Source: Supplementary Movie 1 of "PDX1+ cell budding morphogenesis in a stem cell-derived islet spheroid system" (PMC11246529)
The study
The authors differentiate human pluripotent stem cells in seven stages into small islet-like cell clusters, called islet buds, and examine how these form, how their cells are arranged and how they function.

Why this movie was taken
It is part of testing the function of developing buds; Supplementary Movie 2 films a Stage 7 bud. Here one Stage 6 bud (Mel1 INS-GFP/W human embryonic stem cell line, according to the figure legend) is loaded with Cal-520 AM, a dye that brightens when intracellular calcium rises, and held in a microfluidic chip at 37°C. It is perfused with 3.3 mM glucose for 5 min, then 16.7 mM glucose for 10 min; the label at top left gives the glucose. Single greyscale panel: spinning-disc confocal, 488 nm excitation, 40x objective. The line also carries a GFP insulin reporter; the paper does not say whether it contributes to the signal. Images were captured every 0.6 s; the printed clock runs from 00:00 to 14:58 min. No scale bar.

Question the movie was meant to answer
Does calcium in the cells of a Stage 6 bud change when glucose is raised, in which cells, and how do the cells compare in timing?

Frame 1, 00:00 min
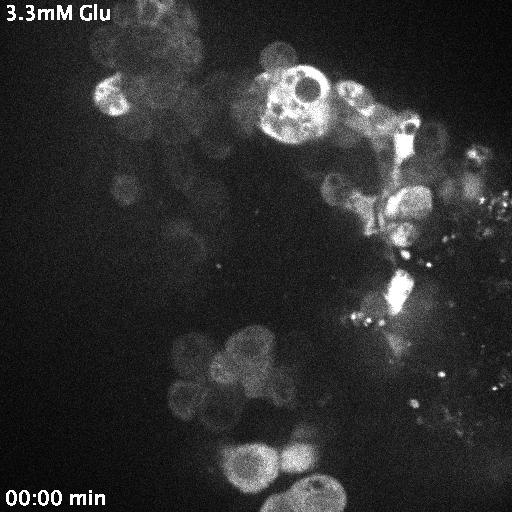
A Stage 6 islet bud is a cluster of still-maturing, stem cell-derived endocrine cells, probably a mixture of insulin-expressing beta-like cells, other hormone cells and some progenitors. In mature beta cells, glucose metabolism raises ATP, which closes KATP channels; the membrane depolarises, voltage-gated calcium channels open, and the incoming calcium triggers insulin release. Connexin-36 gap junctions spread the depolarisation, so neighbouring cells tend to fire together. Stage 6 cells in other studies often have incomplete metabolic coupling, so the step from 3.3 to 16.7 mM glucose asks whether this pathway works here, in which cells, and whether they act in concert.

At 3.3 mM, mature beta cells would be mostly quiet. Here the cells already differ widely: a loose group of rounded cells is dim, several with darker centres that are probably nuclei, while nearby cells and some along the bud's edge are much brighter. One very bright cell or tight cell group is riddled with dark vacuoles, which may mean stress or damage. Brightness in a single frame cannot rank calcium, because dye loading, insulin-reporter GFP and focal depth also contribute. This is therefore a baseline, and each cell's later change against it will be the informative measure.

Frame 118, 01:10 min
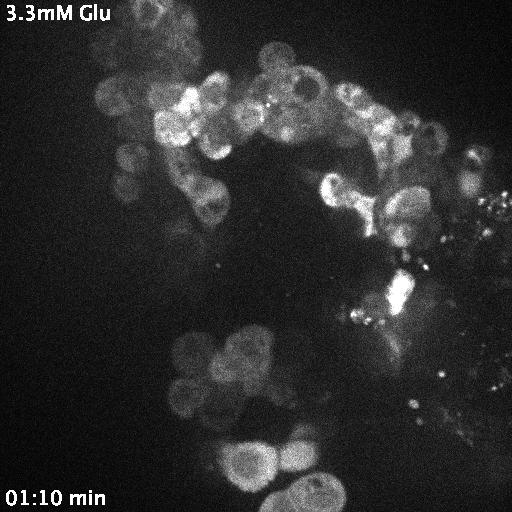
The bud is firing calcium transients while still in 3.3 mM glucose, and the activity passes from region to region rather than rising everywhere at once. Cells that started high recover first: the vacuolated cell or group fades over about a minute while keeping its shape, suggesting slow calcium clearance. My earlier reading of damage is therefore weakened, though dye leakage remains possible.

A dome-shaped cell and its small neighbour, inside one end of the edge chain, fire between 00:48 and 00:51. The curved cell and the edge chain follow from 00:52 to 00:58, ending at the chain cell nearest the vacuolated group. From about 01:04 the almost invisible strand on the other side of that group lights up, together with one lobe of the group, while its main body stays level. By 01:10 part of the chain is already declining. These cells stay in place, and GFP could not change this fast, so Cal-520 is reporting calcium.

This ordered spread over about 20 s suits relay through weak gap junctions or a paracrine signal better than tight electrical coupling, which would align the regions more closely. The lower clusters stay steady. The trigger may be immature excitability or alpha-like cells, which can be active at low glucose.

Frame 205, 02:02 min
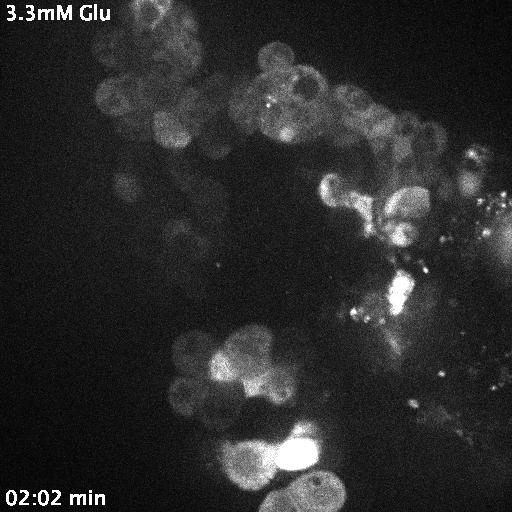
The bud's low-glucose activity now reaches most upper regions and part of the lower clusters, so its cells are linked more widely than separate neighbourhoods would be. Between 01:12 and 01:19 the edge chain fires again, an outer group beyond the strand lights up, a cell past the strand's end flares, and two small adjoining cells in the lower clusters jump. At 01:17 about two thirds of the cells that can be followed are raised together. The order continues the spread that began in the dome-shaped cells, so a relay is more likely than separate firing, perhaps through out-of-focus cells or a diffusible signal.

Most regions decay by about 01:35, probably as calcium entry stops and pumps clear the cytosol. One strand cell and the curved cell stay raised longer, so their entry or clearance differs. The dome pair and curved cell fire again near 01:48, without the edge chain.

The small adjoining pair fires again at about 01:57, some 40 s after its first flare, followed by a cell wedged beside it and joined by a very bright small cell in the cluster below. Their larger neighbours barely change, so contact alone does not recruit a cell; coupling may be patchy, or cell identities differ. This spontaneous activity sets the background for judging any glucose response.

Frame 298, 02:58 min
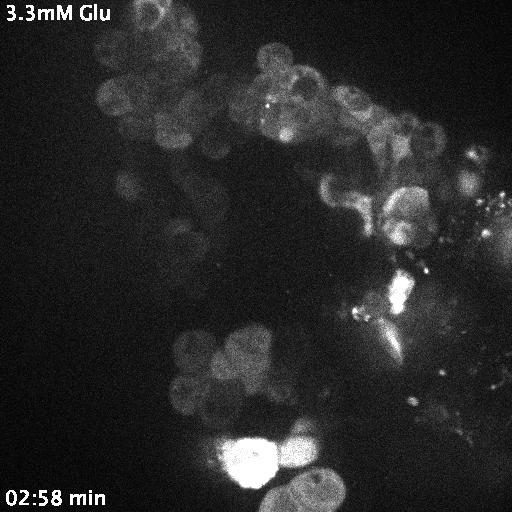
While glucose is still 3.3 mM, the bud's cells fire with different durations, so their calcium entry or clearance probably differs. The two small adjoining cells give brief transients: they have faded by 02:11, fire again from about 02:33 and fade by 02:49. With the events near 01:15 and 01:57, that suggests a roughly 40 s rhythm, perhaps from bursts of electrical activity. The wedged neighbour stays bright alone at 02:11, so it is not locked to them.

In the cluster below, the large cell beside the very bright small cell rises by 02:20 and is still high at 02:58. Prolonged entry, store release or slow pumping could explain this. A spindle-shaped cell near the debris also flares by 02:20 and declines slowly.

The edge chain's quiet was only a pause. After the curved and small dome cells brighten near 02:29, most of the chain fires between 02:31 and 02:36, within a few seconds of the small adjoining pair and its very bright neighbour. Chain and pair also fired together at about 01:15, so a signal shared across the bud is becoming more likely than chance. The chain cell nearest the vacuolated group is brightest only by 02:49, consistent with slower recruitment at that end.

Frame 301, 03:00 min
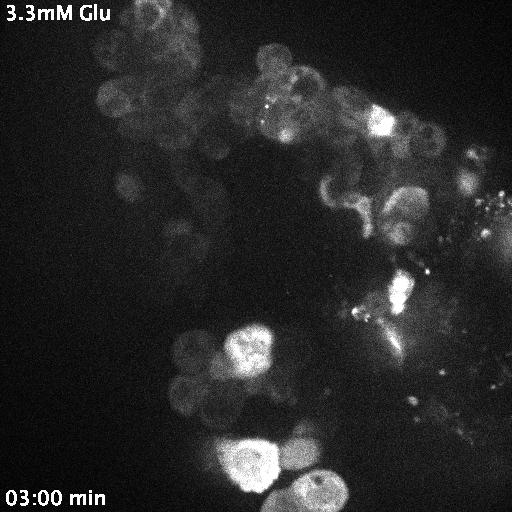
The apparent jump of two cells at 03:00 probably spans a short break in the recording, so it cannot show how fast their calcium rose. Between neighbouring images, a strand cell that had been clearing slowly for over a minute drops to its resting level, the very bright small cell loses about a third of its signal, and the dome pair and most edge-chain cells fall too. The debris also shifts in the same step. Cells with such different recovery rates would not all lose this much together unless some time was missing.

Across the gap, the large upper cell of the lower clusters went from a modest signal to intense Cal-520 fluorescence, and one cell in the edge chain flared while the cells beside it are low. Calcium entry through voltage-gated channels or release from stores could produce either rise, and the two need not have begun together. Because their immediate neighbours are not raised, recruitment is selective at this moment.

In the lowest cluster, the large, long-active cell now shows a dimmer centre, probably its nucleus, so it is probably beginning to clear calcium, as its small partner has. A neighbour below them brightens moderately.

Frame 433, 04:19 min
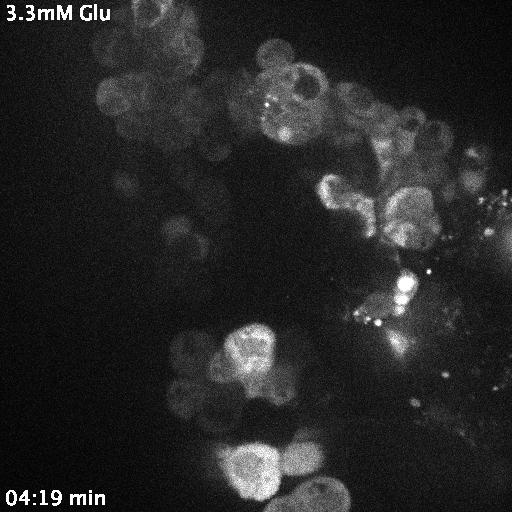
Still in 3.3 mM glucose, the bud's lower clusters fire their most widespread event so far, and the inner edge chain takes part. Straight after the probable break at 03:00, the small adjoining pair, the spindle-shaped cell, the curved and dome cells, inner edge-chain cells and faint cells between the lower clusters brighten between 03:01 and 03:07, joining the large upper cell and the long-active cell. The small partner and the cell below are saturated by about 03:10. The pair and the chain have now fired within seconds of each other three times, so unseen cells out of focus may link them, or a diffusible signal may reach both. Whatever interrupted the recording could also have disturbed the bud and triggered this event.

Recovery differs: the adjoining pair is dim by 03:27 and the partner and the cell below mostly by 03:45, while the spindle-shaped and long-active cells decline slowly. The small partner's earlier fading was a dip before this flare, not lasting clearance.

The edge-chain cell nearest the vacuolated group flares at about 03:07 and again by 03:25, so it fires in short repeats while its neighbour stays bright.

By 04:19 the large cell and then the pair rise again; the wait exceeds a minute, so the 40 s rhythm is irregular.

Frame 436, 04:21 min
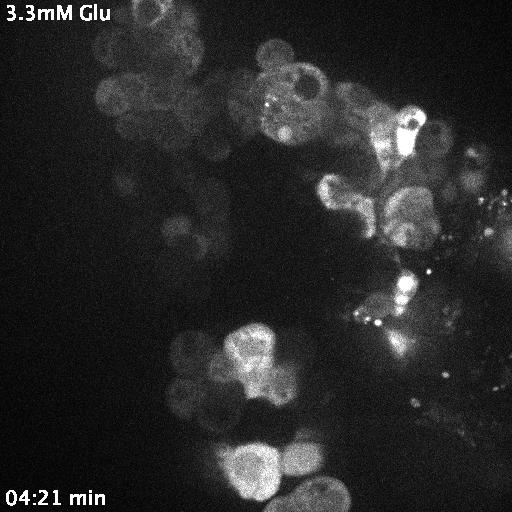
Still in 3.3 mM glucose, one tapered cell, or a tightly joined pair, in the edge chain fires within about two seconds, as the steepest part of an event that spans two regions. Its cytoplasm goes from dim to saturated Cal-520 signal, while a round inclusion stays dark, probably a vacuole that excludes the dye. So steep a rise suits a burst of calcium entry through voltage-gated channels, although release from internal stores could match it. One inner neighbour had already begun to rise by 04:19 and keeps climbing, and the next is just starting, so activity is moving along the chain. The outer neighbour barely changes and the main vacuolated body stays level, so recruitment is selective.

In the lower clusters, the small adjoining pair fires in the same two to four seconds while the large cell above is nearly unchanged. The long-active cell below holds its elevated calcium. The pair and edge chain also fired within seconds of each other near 01:15, 02:33 and 03:03, so this overlap is unlikely to be chance, although no activity is visible between them. Out-of-focus cells or a shared diffusible signal could connect them.

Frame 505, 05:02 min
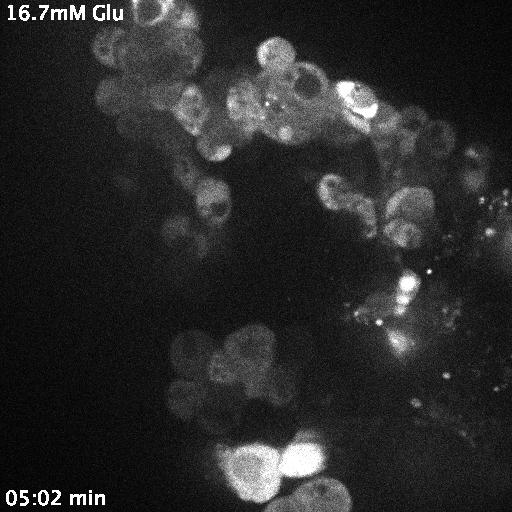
The bud's strand of cells across from the edge chain fires just as the label switches to 16.7 mM glucose, but this is probably not yet a glucose response. Several of its cells, and one lobe of the vacuolated group, are dim at 04:58 and already bright at 05:00. Fresh medium must first reach them and be metabolised; in the companion Stage 7 bud, filmed the same way, calcium rises only about 50 to 60 s after the label changes. The strand also fired around 01:04 to 01:10 in 3.3 mM glucose.

In the edge chain, the event that began at 04:19 sweeps along to the cell nearest the vacuolated group and a round cell touching that group, which jumps by 04:26. The chain is crossed in about six seconds, which suits coupling between neighbours, though the main vacuolated body stays level. The chain cell nearest that group climbs again from about 04:37 and stays high as the tapered cell fades. Cells in the outer group beyond the strand also begin to rise from about 04:30, still before the switch.

The small adjoining pair and the large cell above recover together by about 04:50. Below, the small partner has risen to near saturation while the long-active cell stays level, so recovery remains local.

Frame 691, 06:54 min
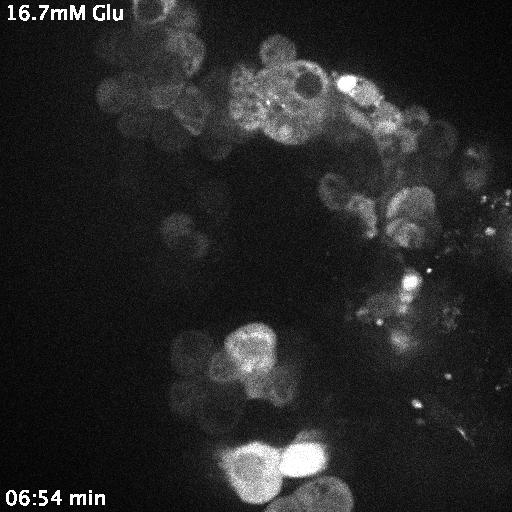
The bud shows a broad upper-region event just after the switch and then the first firing of cells that were silent at 3.3 mM, although no rise is shared by the whole bud. Between 05:07 and 05:13 the edge chain, the round cell on the vacuolated group and the outer group beyond the strand all brighten. This is probably too early to need glucose metabolism, but parts of it last: the chain cell nearest the vacuolated group stays high throughout, and an outer-group cell for about a minute. The main vacuolated body rises from about 05:31 and then eases; this second reversible rise further weakens dye leakage or damage as its explanation.

Below, a large round cell flares at about 05:45 and a neighbour on its flank at about 06:04, both quiet for the whole low-glucose period. The long-active cell surges at 06:00 and is nearer its earlier level by 06:54. The small adjoining pair keeps firing in smaller, frequent flares, and the large upper cell climbs steadily from about 06:30.

In other stem cell-derived islets, some cells oscillate at low glucose and change little at high glucose, while others are quiet until glucose rises (PMC9287162). The newly recruited cells fit the second kind, but five minutes of baseline cannot exclude spontaneous firing.

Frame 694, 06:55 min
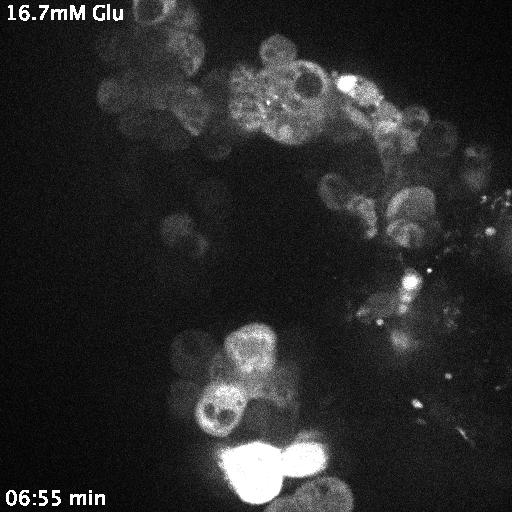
Two cells in separate lower clusters fire within about two seconds of each other, nearly two minutes into 16.7 mM glucose. The inclusion-bearing cell, barely visible and silent throughout 3.3 mM, goes to strong Cal-520 signal, its dye-excluding inclusions, probably vacuoles, staying dark. The long-active cell below surges again to saturation, hiding its dimmer centre. Such steep rises suit voltage-gated calcium entry, though store release could match them.

The inclusion-bearing cell also brightened slightly just after the long-active cell's surge at 06:00, so the two may share a link, perhaps through a faint cell between them, although glare could explain that cell's brightening. The long-active cell's small partner was already bright, so it may have helped.

The event is not confined to these two. One lobe of the vacuolated group and a strand cell rose two to four seconds earlier, and the small adjoining pair is starting to rise now, while the large upper cell, the flank and round cells and most of the edge chain show little change. This looks like a partial spread across the bud with selective recruitment. Similar multi-region events occurred at 3.3 mM, but not in the inclusion-bearing cell, which makes that cell the more interesting candidate for glucose recruitment.

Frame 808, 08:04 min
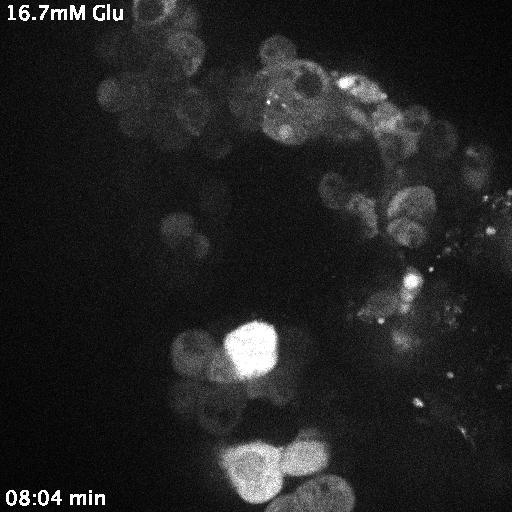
The large upper cell in the lower clusters now holds high calcium, which makes it a better candidate for a glucose response than earlier brief flares. It goes from moderate to saturated Cal-520 signal between 07:06 and 07:26 and is still saturated at 08:04. In mature beta cells, closed KATP channels can sustain calcium entry this way. Its flare at 3.3 mM was as strong but had halved within about 25 s of its peak, so this response is longer; saturation hides any oscillations.

Its neighbours take part in a second staggered event. After the inclusion-bearing cell is dim, by about 07:25, and the long-active cell has largely recovered, by about 07:39, activity returns: the small adjoining pair, inner edge chain, curved cell and one lobe of the vacuolated group rise near 07:31, the cell in the lowest cluster and a strand cell near 07:37, and the round and inclusion-bearing cells by about 07:46, with the long-active cell just after. Most have fallen by 08:04. The order, spread over some 15 s, suits a slow relay through weak coupling or paracrine signals better than coincidence. The inclusion-bearing and long-active cells again fire within seconds of each other. The bud still shows no single simultaneous rise.

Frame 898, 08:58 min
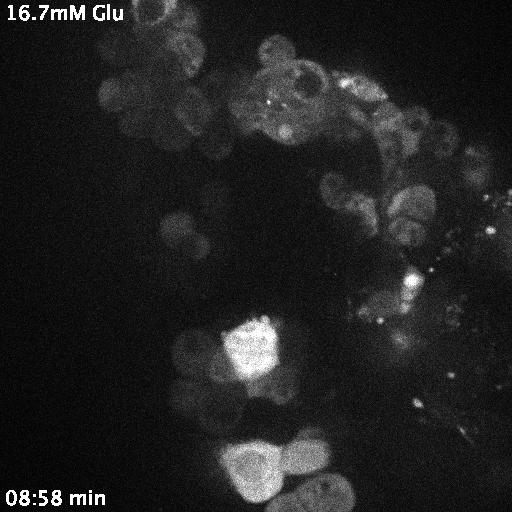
The large upper cell now looks as if it may be suffering calcium overload, so I trust it less as a glucose responder than I did in the last note. Its Cal-520 signal stays very high for the whole interval. By 08:40 small bulges appear along its free edge, and by 08:58 its outline is rougher and its interior mottled. Prolonged high calcium can loosen the membrane from the actin cortex, producing blebs, though reversible blebbing or a small focal shift is possible. The wedged cell against it fires strongly at 08:13 and is low by 08:31, so contact did not impose the sustained state.

The wedged cell is part of a cross-bud event. Within about four seconds, from 08:11 to 08:15, most of the edge chain fires, the dome-shaped cell and the small adjoining pair rise modestly, and the wedged cell peaks. The outermost edge cell and the round cell on the vacuolated group follow by about 08:22 while the main vacuolated body stays level, a lag that suits weak coupling or paracrine relay at the margins. Most of these cells have largely recovered by 08:58. The near-coincidence of chain and pair repeats what was seen at 3.3 mM, so it shows a link between regions but not a glucose effect.

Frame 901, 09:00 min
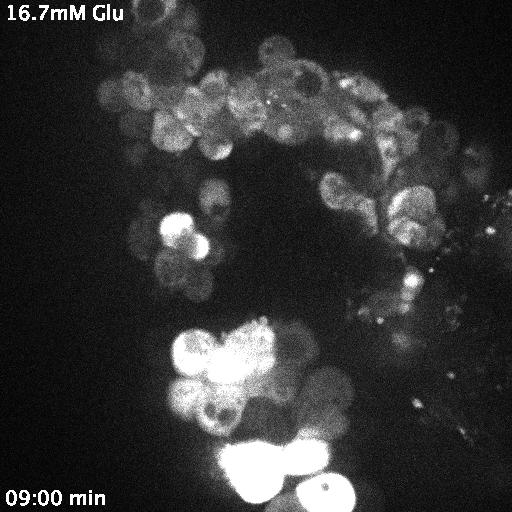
About four minutes into 16.7 mM glucose, the bud appears in its first nearly bud-wide calcium rise. From one image to the next, Cal-520 signal jumps in the small adjoining pair, most of the lower clusters, the strand, the curved cell and inner edge-chain cells. Cells that were almost invisible appear too, including the inclusion-bearing, round and flank cells that never fired at 3.3 mM. Debris, the round cell on the vacuolated group and outer edge cells do not brighten, so this is not an illumination change.

The jump probably spans a short break in the recording, as at 03:00: debris shifts in the same step, and almost every cell is already at its peak, whereas earlier rises usually took several seconds. The cells therefore rose close together, but neither the two-second speed nor the starting site can be trusted.

Spreading depolarisation through gap junctions and out-of-focus cells could explain such wide recruitment, with glucose closing KATP channels and making more cells excitable. The break at 03:00 was also followed by a multi-region event in low glucose, so a disturbance to the bud is a serious alternative. A slower spread reached about two thirds of the cells near 01:17 as well, so this single event cannot prove a glucose response. The blebbed cell was already near saturation, so its participation cannot be judged.

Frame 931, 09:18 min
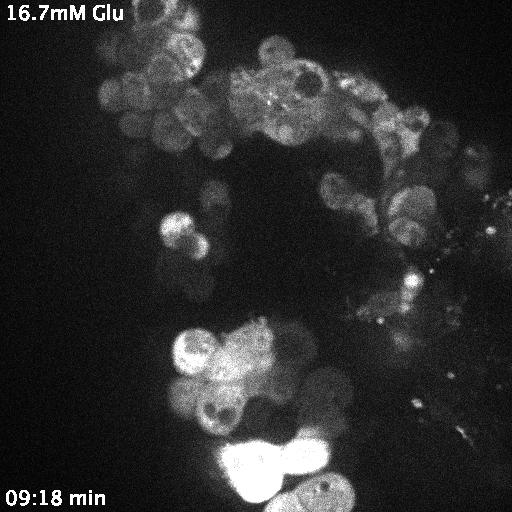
The bud's near-synchronous event is already ending, so this is a coordinated transient rather than a sustained calcium rise. Late recruits follow within seconds: the tapered edge-chain cell and a further lobe and strand cells between 09:01 and 09:03, then the outer group beyond the strand and the round cell on the vacuolated group between about 09:05 and 09:09. By then nearly every cell that can be followed has risen; the outermost edge cell hardly joins. A depolarisation reaching less excitable or weakly coupled cells could explain the lag, as could a paracrine signal. These visible steps show that the event did spread, whatever was lost at 09:00.

The synchrony breaks up in recovery. Inner edge-chain cells fade clearly by 09:12, the small adjoining pair more slowly, while the outer group and vacuolated group remain raised. Calcium entry probably stops in many cells together, after which each clears calcium with its own pumps and stores. Below, the long-active cell and its partner stay near saturation; the neighbour beneath falls as a cell beside it brightens.

The blebbed upper cell also drops out of saturation, so my calcium-overload reading is weakened: it can still clear calcium. Whether these waves repeat will be the better test of a glucose effect.

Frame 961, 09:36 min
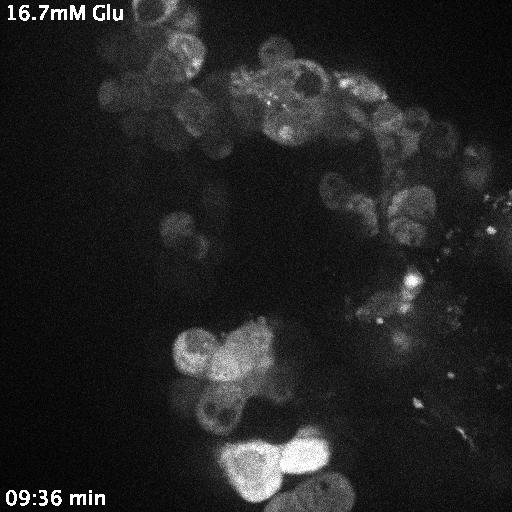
The bud's cells are mostly in recovery after the shared transient, and no second bud-wide rise has followed. Cal-520 signal falls in the strand, the edge chain, the small adjoining pair and the faint cells beside the lower clusters, while debris stays bright. The pair loses about half of its remaining rise within some 10 s. The round cell beside the blebbed cell declines more slowly, and the long-active cell leaves saturation only gradually, showing its dimmer centre again. Its partner stays brighter. Calcium entry has probably stopped in most cells, with pumps and store uptake setting each cell's pace; residual entry could prolong the slowest recoveries.

The small cell wedged between the round and blebbed cells flares at about 09:30 and is falling by 09:36, and the inclusion-bearing cell beside it gives a small rise at the same moment, while the round and blebbed cells continue to fall and the long-active cell does not join. The wedged cell also fired at 08:13, so local excitability persists alongside the shared event. The blebbed cell keeps its bulges as its calcium eases, so its altered surface outlasts the calcium peak, whether or not calcium caused it.

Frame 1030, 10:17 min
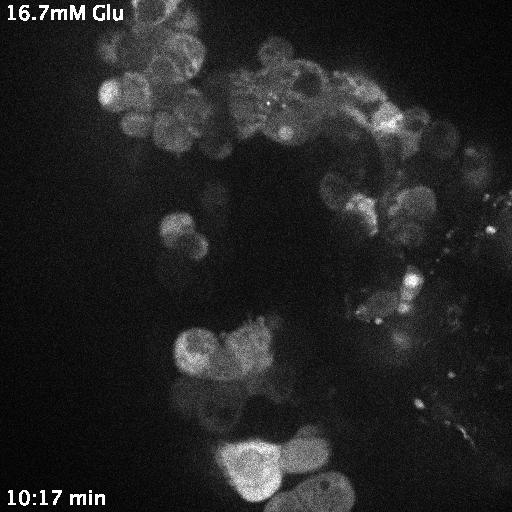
The bud's cells recover briefly, then a new front of activity crosses the bud. By 09:43, the outer group beyond the strand and the round cell on the vacuolated group flare, with a smaller rise in the edge chain, then largely recover by 09:55. The lower clusters keep clearing calcium: the long-active cell's partner loses its near-saturated signal by 09:50, and the long-active cell itself stays raised.

At about 10:08, small cells in the outer group light up. By 10:10 to 10:12 the strand, a faint cell at its far end, the two touching cells beyond it and the round cell beside the blebbed cell have risen, and one outermost cell of the outer group flares strongly. An edge-chain cell on the other side of the vacuolated group follows near 10:15 and the lower part of the curved cell by 10:17, as the first cells fade. The vacuolated body between them stays level.

This order, over about 9 s and in two directions from one starting region, suits relay by weak coupling or paracrine signals better than coincidence. Widespread activity thus returns about 70 s after the 09:00 event, without its tight synchrony. High glucose may be promoting it, but a similar front crossed the bud at 3.3 mM between 00:48 and 01:17.

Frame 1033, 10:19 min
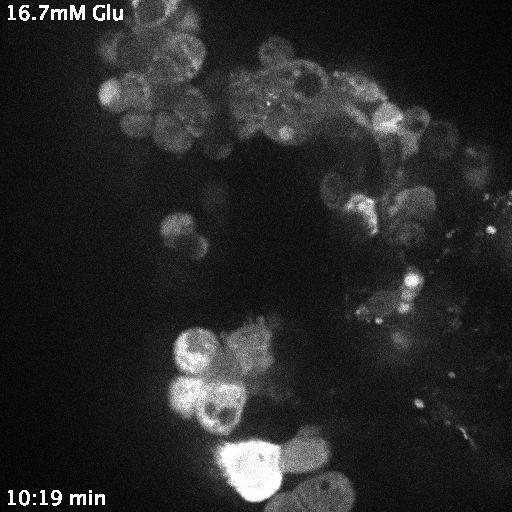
Three neighbouring cells in the lower clusters fire together within about two seconds, probably because the front that began at 10:08 has now reached them. The inclusion-bearing cell and the cell pressed against its flank go from barely visible to strong Cal-520 signal, with two dye-excluding inclusions, probably vacuoles, staying dark. The long-active cell below surges to near saturation, and the round cell, which had already fired with the front, brightens again. The steep rise suits voltage-gated calcium entry, although store release remains possible.

The inclusion-bearing and long-active cells also rose within seconds of each other near 06:00, 06:55, 07:47 and 09:00, so a selective link, perhaps gap junctions through out-of-focus cells, is more likely than chance. It is not obligatory: the long-active cell fired at 02:15 without the other, and the inclusion-bearing cell rose slightly at 09:30 without it.

The long-active cell's small partner is barely raised, which weakens my 06:55 suggestion that it helps trigger the surge. The small adjoining pair and the tapered edge-chain cell only begin to rise, so the front may still be spreading. The three cells and the round cell were all silent at 3.3 mM except the long-active one, which again points to recruitment under high glucose.

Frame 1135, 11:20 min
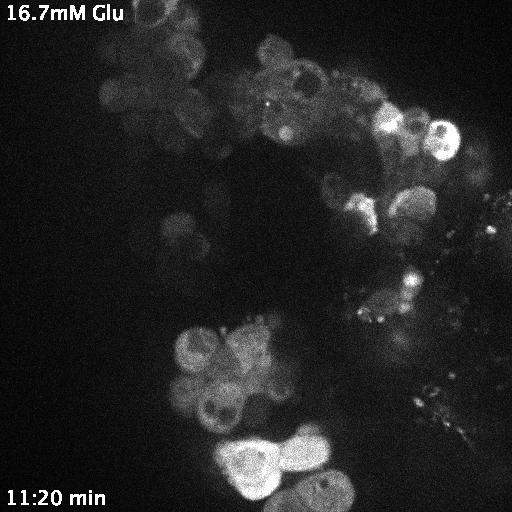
The bud's front finishes crossing the lower clusters, and three cells there then hold raised calcium instead of returning to rest. Between about 10:21 and 10:26 the small adjoining pair, the wedged cell, the long-active cell's partner and the tapered edge-chain cell fire, and the two touching cells between regions fire again. Because the partner follows the long-active cell, it is more likely driven than driving, perhaps through weak coupling or a paracrine signal.

Many of these cells recover by about 10:50. The round, inclusion-bearing and flank cells instead level off at roughly two to three times their steady 3.3 mM signal and stay there, whereas between earlier flares they returned to rest. Persistent calcium entry through channels held open by glucose metabolism would do this; slow clearance after a strong event is the alternative. These cells were silent at 3.3 mM, so this is the best sustained candidate for a glucose response.

The edge chain fires again from about 10:57. Then, between 11:17 and 11:20, its outermost cell flares, while the partner, the cell beneath it, the small adjoining pair, the tapered cell and the dome-shaped cell all rise, with the outermost cell in the lead. Edge chain and lower clusters are again active within seconds, so a link between them remains more likely than chance.

